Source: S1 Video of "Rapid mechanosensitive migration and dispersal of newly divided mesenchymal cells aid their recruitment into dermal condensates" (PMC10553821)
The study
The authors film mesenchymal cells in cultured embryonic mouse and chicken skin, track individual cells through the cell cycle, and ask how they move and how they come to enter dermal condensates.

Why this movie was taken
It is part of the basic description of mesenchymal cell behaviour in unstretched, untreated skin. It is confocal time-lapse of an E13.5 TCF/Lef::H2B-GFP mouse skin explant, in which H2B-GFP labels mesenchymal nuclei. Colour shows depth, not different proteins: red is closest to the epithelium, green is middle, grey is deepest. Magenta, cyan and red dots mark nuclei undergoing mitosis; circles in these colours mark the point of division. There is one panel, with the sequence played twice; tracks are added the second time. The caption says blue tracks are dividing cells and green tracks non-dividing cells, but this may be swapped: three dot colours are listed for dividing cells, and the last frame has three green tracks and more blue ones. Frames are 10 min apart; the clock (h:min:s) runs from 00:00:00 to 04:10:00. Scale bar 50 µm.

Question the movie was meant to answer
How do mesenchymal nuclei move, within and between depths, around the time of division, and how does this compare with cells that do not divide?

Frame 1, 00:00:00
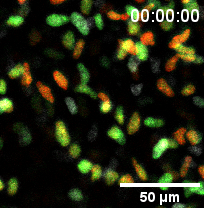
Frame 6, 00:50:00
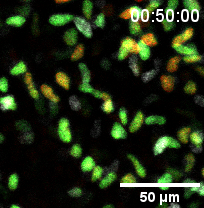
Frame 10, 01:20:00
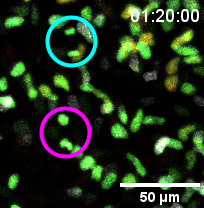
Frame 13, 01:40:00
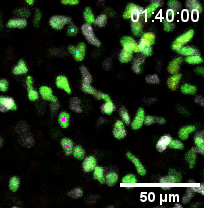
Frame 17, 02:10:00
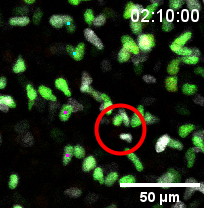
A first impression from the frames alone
The fastest 'non-dividing' cell has an untracked partner moving the opposite way, and the two spread as far as true sisters. Seen: the slender tracked nucleus and its neighbour start roughly 6-7 µm apart in projection. They are about 14 µm apart at 00:50, 20 µm at 02:10, 35 µm at 03:20 and 48 µm at 04:10 (my estimates). They head in opposite directions, roughly along the axis on which the marked daughter pairs spread. The partner becomes triangular, then long and narrow, and moves against the shared drift after about 03:20. The final gap falls within the 44-52 µm reached by real sisters. Inference: these may be daughters of a division just before recording began, which would put a post-mitotic cell in the non-dividing comparison group. If they are unrelated, two interphase neighbours can repel or disperse as far as sisters do, and paired spreading is not specific to division. Either reading changes the dividing versus non-dividing comparison. They register at different depths at first, so a division tilted in depth is possible, but so is simple overlap.

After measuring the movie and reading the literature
Two touching skin nuclei drift far apart
In one film, two nuclei that overlap in view at the start end about 49 µm apart, as far as true sister cells do, but whether they are sisters cannot be settled, and their close start and staggered movement make it less likely than not.

The study shows that dermal mesenchymal cells disperse mainly just after division. The first reader saw that the fastest cell in the non-dividing set starts against an untracked nucleus and that the two end as far apart as sisters. Were they sisters born before filming? The tests that would decide this, earlier frames, the z-stacks or a cell-cycle marker, could not be run.

The spreading, in one pair in one film, is real. After removing repeated frames, the centroid gap grows from 6.8 µm to 13.4 at 00:50, 34.6 at 03:20 and 49.3 at 04:10. Drift is negligible and both nuclei can be followed throughout. Three of three marked sister pairs in this film end at 44-52 µm.

The route differs from a typical sister separation. In seven of seven marked divisions outside condensates, sisters first appear 12-15 µm apart and never come below 9.9 µm, whereas this pair begins at 6-7 µm. These are chosen examples, and in S7 one of two condensate pairs returned to 5.1 µm, so the gap is suggestive only. The two cells also take turns: the tracked cell covers 20 µm by 03:00, while its neighbour is then only 6 µm from its start and makes its main move after 03:20. That argues against repulsion on contact and against sisters leaving together, though an S3 sister also jumped late. Depth colour did not help: the initial difference is ordinary for any two nuclei and shrinks into the sister range.

Other results favour a recent birth. The tracked cell's 29 µm exceeds the other eight blue tracks (6-17 µm), and both cells are outliers to the authors' non-dividing fit. A rough comparison ranks two newborn cells first, one second, none last; it is post hoc and uses mean rates. Of ten neighbour pairs followed in S1, two spread beyond 12.5 µm in 150 min, and both include a marked dividing cell beside what looks like a non-sister. So one newborn cell leaving a neighbour is enough to explain early spreading here. The tracker loses fast nuclei, so the survey cannot show how rare such spreading is among older cells.

The paper defines non-dividing as not observed to divide, which admits newly born cells; I found no comment on it. An early speed excess in relaxed non-dividing cells is shared by mothers, so it proves nothing.

Verdict: observation confirmed, cause undetermined. Sisters about 20%; the tracked cell newborn about 50%; repulsion about 10%. The residue is a methods caution about one cell, which a reporter such as that in PMC6107334 could test.

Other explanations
1. Sisters of a division before 00:00 (about 20%). For: opposed paths, end gap, a check ranking, late sister bursts. Against: starting gap (0 of 7 non-condensate pairs this close; 1 of 2 condensate pairs did) and sequential motion.

2. T newborn, P unrelated (about 30%). For: T's speed and persistence. In S1, the only 2 of 10 followed neighbour pairs to spread beyond 12.5 µm in 150 min (19.2, 21.2 µm) each include the marked dividing cyan cell and, judged by position, a non-sister neighbour; T-P reaches 22.8. So a newborn cell can leave an unrelated neighbour this fast. No sister for T was found: an orange nucleus 14-15 µm away at T's depth stays about 10 µm from T (10.0 to 10.4 µm over 150 min), unlike a dispersing sister.

3. Both older interphase cells parting by chance (about 35%). For: rare fast cells are reported. Against: both are outliers to the authors' non-dividing fit.

4. Contact repulsion (about 10%). For: T leaves after apparent contact. Against: P stays within about 3.5 µm for two hours and bursts when the gap is about 35 µm. Contact itself is not shown; only nuclei are labelled.

5. Drift, repeated frames or identity swap (under 5%): checks.

Reader's alternative, that unrelated neighbours spread as far as sisters in general: unsupported; 8 of 10 S1 pairs ended at 7-12.5 µm after 150 min, and 2 of 2 in S2 and 6 of 6 in S8 at 17 µm or less. The survey misses fast cells.

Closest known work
Nearest opened: PMC10553821 (source): newborn cells migrate fast for about 180 min. Same: T's speed and duration. Different: T is in the non-dividing set. What is left as new is one candidate cell for misclassification, unproven.
PMC6107334 (opened at passages): Fucci mouse skin, non-condensate fibroblasts tracked at matched cell-cycle phase, the control needed here; no paired spreading in passages read.
PMC5507405 (opened at passages): origin of the time-lapses; undirected dermal movement before condensation; cell-cycle age not separated in passages read.
PMC4509518, PMC4398973, PMC4761371 (abstracts only, not opened): contact inhibition of locomotion disperses cells; same idea as rival 4, other systems or reviews.

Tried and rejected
Earlier frames: template match to S2, S3, S8, S9 scored 0.46-0.63, no positive control; S2, S3, S8 did not look like this field by eye.
Nuclear area and summed GFP as an early-G1 mark: P about 60-70 and T about 60-90 µm² overlap with known daughters (about 40-90) and the field (median 55-67); uninformative, some segments merge.
Depth colour as proof of different depth: downgraded; falls within the sister range after 00:50 and is ordinary for random pairs at the start.
Minimum sister gap as a firm exclusion: downgraded by the S7 pair at 5.1 µm.
Neighbour survey: tracker loses fast nuclei; 1 of the 10 S1 pairs includes a fragment of T itself.
Early speed excess of non-dividing cells as proof of contamination: rejected, mothers show it too.

